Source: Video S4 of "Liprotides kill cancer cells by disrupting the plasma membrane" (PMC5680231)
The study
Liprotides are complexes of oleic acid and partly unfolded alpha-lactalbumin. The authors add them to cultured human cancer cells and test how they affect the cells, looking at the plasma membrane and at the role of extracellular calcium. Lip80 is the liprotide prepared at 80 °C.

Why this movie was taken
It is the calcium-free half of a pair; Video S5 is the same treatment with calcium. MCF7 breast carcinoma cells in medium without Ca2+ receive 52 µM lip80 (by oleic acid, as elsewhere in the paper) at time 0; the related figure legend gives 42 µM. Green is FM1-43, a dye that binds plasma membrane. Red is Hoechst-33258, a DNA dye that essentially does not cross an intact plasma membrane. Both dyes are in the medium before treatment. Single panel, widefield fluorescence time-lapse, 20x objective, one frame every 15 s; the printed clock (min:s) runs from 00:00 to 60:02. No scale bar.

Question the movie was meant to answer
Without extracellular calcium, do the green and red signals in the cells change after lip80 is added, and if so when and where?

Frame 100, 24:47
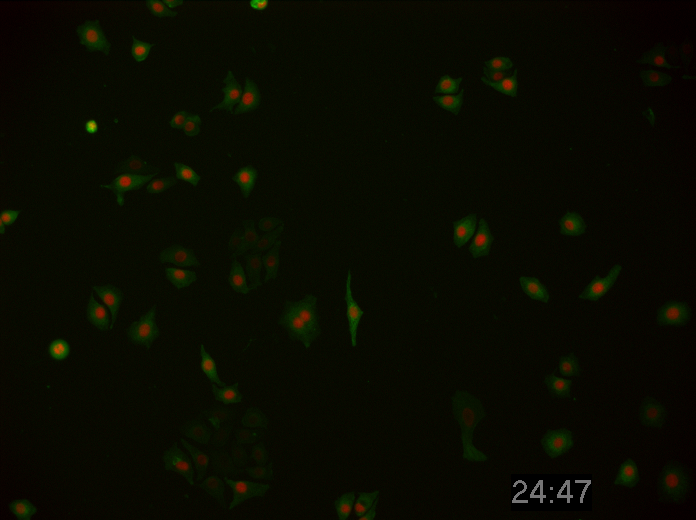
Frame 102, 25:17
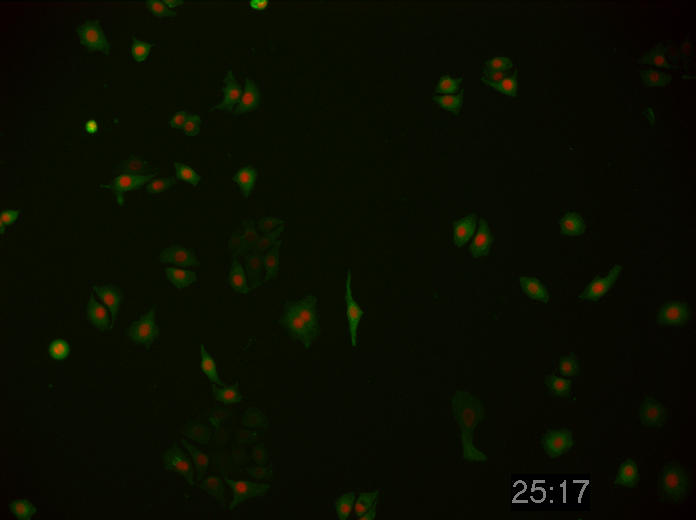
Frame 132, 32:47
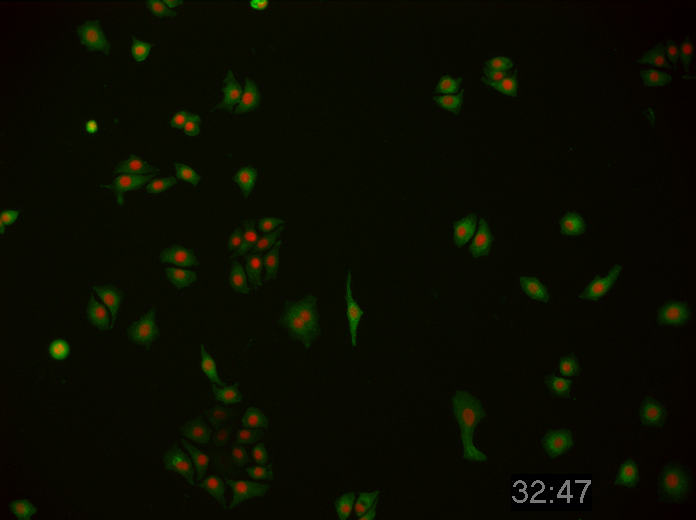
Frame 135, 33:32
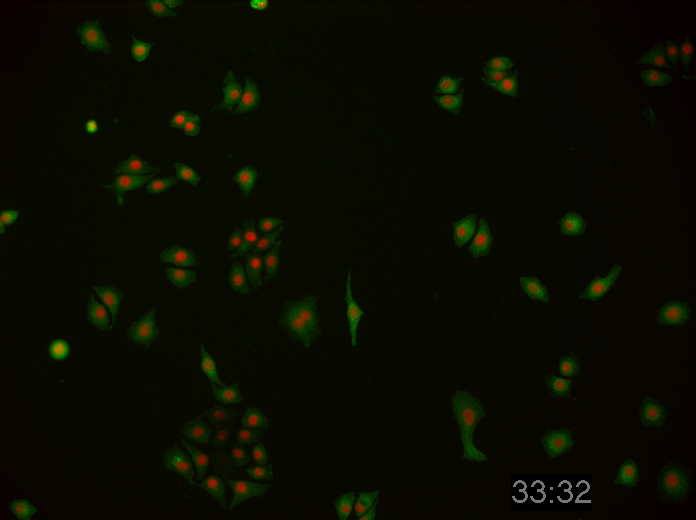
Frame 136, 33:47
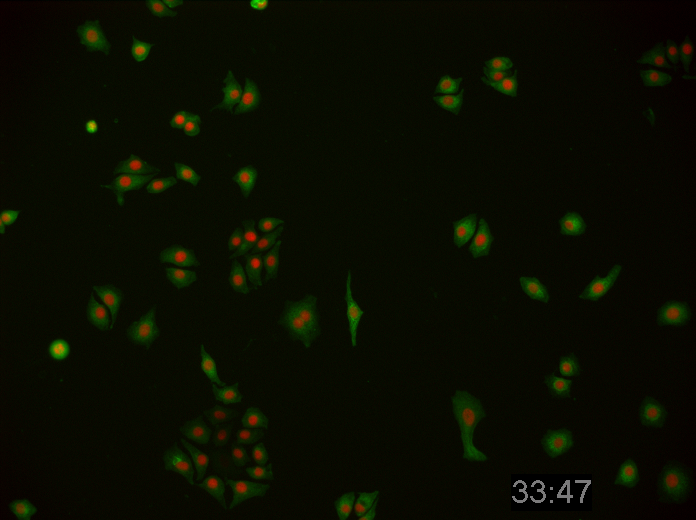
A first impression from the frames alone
Membrane failure runs roughly from the colony edge inward, with the innermost cell delayed to about 38-45 min. Seen: margin nuclei stain with Hoechst from about 22-29 min, cells further in by about 33-36 min, and the innermost nucleus rises only from about 38 min and fills by about 45 min. Most isolated cells are stained by 25 min. Late filling is still abrupt, so the delay lies mainly before the breach. Inference: inner cells have less exposed membrane, lip80 is depleted locally, or central cells are intrinsically tougher. Nothing in the background predicts position-dependent susceptibility. One late cell near the upper edge breaks the order, and the smaller colony shows no clear order.

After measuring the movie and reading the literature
Crowded cancer cells are breached later
In four films of breast cancer cells treated with a membrane-breaking fat-protein complex, cells with five or more close neighbours were typically breached about 6 to 14 minutes later than cells with one or none; why they last longer is untested.

Liprotides kill cultured cancer cells by breaking the plasma membrane. The first reader saw, in the calcium-free movie, a broad MCF7 colony failing from rim to centre, with one central cell holding out. I timed each nucleus by its steepest rise in Hoechst.

What fails first: the rim-to-centre wave is not a rule. In S4, S2 and S1 the deepest cell is the last to breach in only 4 of 13 colonies (1.6 expected by chance), and in the reader's own colony the order is not significant once the two stalk cells are left out (rho 0.44, p 0.13). The late central cell is real: 39.8 min, against 17.8-33.2 min for the other 14.

What holds is simpler. Cells with more nuclei close by breach later. In this movie all 20 cells with five or more neighbours breach after the median of the 37 cells with one or none, 27.4 against 20.0 min. The same holds for 31 of 32 cells in S2, 38 of 38 in S1 and 156 of 162 in S3, where the dose is fourfold. Because cluster-mates are not independent, I also used one value per cluster: rho 0.48-0.55 in all four movies. Cell size and field position do not explain it in S4. S5, with calcium, shows no onset relation, but it ends before most breaches can be timed, so the calcium-containing partner cannot confirm or refute it.

Why is not settled. Only neighbours within 45 px delay the breach in S4, S2 and S1, which disfavours long-range depletion. Crowded cells also carry less green dye from the first minutes and less leaked Hoechst before breaching. This fits limited access to the membrane. But green does not carry the effect: given neighbour number it barely predicts onset, while neighbour number predicts onset given green. Intrinsic toughness of colony cells stays a serious rival, since cluster-mates share extra timing in S1-S3. Physical contact, oleic acid loading and membrane state were not measured.

The source paper gives population curves and says cells are permeabilized. Results, Discussion and Methods do not mention position or density, though Figs 2b and 4c show fields where it can be seen. The nearest opened work reports more nanoparticle uptake at low density or at colony edges, and stronger interferon responses at edges. Left as new is the timing of single-cell breach by a liprotide. The deciding test is labelled oleic acid per cell under perfusion, in colonies of controlled size, with longer recordings in calcium.

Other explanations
1. Intrinsic toughness of colony cells (membrane composition, tension, repair, clonal sublines), about 33%. For: cluster members share residual onset after neighbour number and position in S2 (0.32), S1 (0.22) and S3 (0.20); neighbour number acts beyond green. Against: no such residual in S4 (-0.03); it does not by itself predict low green in the first minutes. Ca2+-triggered repair as sole cause is unlikely, because the effect is strong in Ca2+-free S4; other toughness was not tested.
2. Local depletion of liprotide, about 12%. For: unstirred medium is plausible (inference); S3 has a 45-90 px term (t=2.9); among sparse cells alone, far neighbours (60-140 px) go with later onset in S2 (0.43, n=27) and S1 (0.52, n=19), not S4 (0.18, n=39). Against: no 45-90 px term in S4, S2, S1; neighbours at 90-180 px go with earlier, not later, onset in S2 (t=-2.9) and S3 (-6.1); the effect persists at 212 µM. Depletion within one colony is not excluded.
3. Field gradient, focus, display, about 5%. S3 has strong x,y gradients (t=5.8, 6.8) and S2 a weaker x term (2.6), with the neighbour term remaining; none in S4 or S1. Onset is normalised per nucleus.
4. The edge-to-centre wave as partly chance plus neighbour number: favoured over a true travelling wave.

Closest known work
Nearest opened: PMC12075422 (passages): A549 cells take up about 50% more silica particles at low density, attributed to available surface area. Same: crowding lowers exposure per cell. Differs: slow uptake over 6-48 h, not timed lysis; it also finds 30-50% higher uptake per unit area in dense cells.
PMC10912784 (opened, passages): isolated and colony-edge epithelial cells respond more to interferon, graded with depth, through restricted access to basolateral receptors. Differs: receptor signalling.
PMC9194857 (opened, abstract and methods): peripheral cells of B16 colonies take up more nanoparticles. Differs: endocytosis over 24 h.
PMC6298785 (abstract only, not opened): E. coli absorbing LL37 protects the population; a parallel for depletion.
Left as new: timed, single-cell membrane breach by an alpha-lactalbumin-oleate complex that depends on neighbour number. Searches showed no such report; they cover PubMed Central titles and abstracts only, and one last HAMLET search was refused.

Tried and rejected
Edge-to-centre wave as a rule: deepest cell last in 4 of 13 colonies; depth rho negative in 3 of 13, including S1's compact 7-cell colony (-0.37). Pooled depth within colonies is positive but weak: S4 0.41 (p 0.022), S2 0.38 (0.0145), S1 0.31 (0.0095); S5 -0.49.
Neighbour number within clusters: S4 0.58, S2 0.29 (p 0.049), S1 0.35, S3 0.23; S5 -0.43.
Green as mediator: failed. Green vs onset is absent in S5 (-0.18). Spread area as driver: rho -0.16 to -0.27. Longer rise in late cells holds in S4 (0.46) and S3 (0.48), not S2 (-0.20) or S1 (-0.04).
A fixed red level at breach was not established: median 7.4 in S4, 7.6 in S2 (IQR 1.9-18.3), 3.3 in S1.
In S5, red at 30-33 min is lower in crowded cells (-0.42), but that is a level, not an onset.
The first half-maximum onset counted clock digits as nuclei in S1 and S5; later calls use steepest rise with the clock area removed. Checks failed and were rerun as a check.

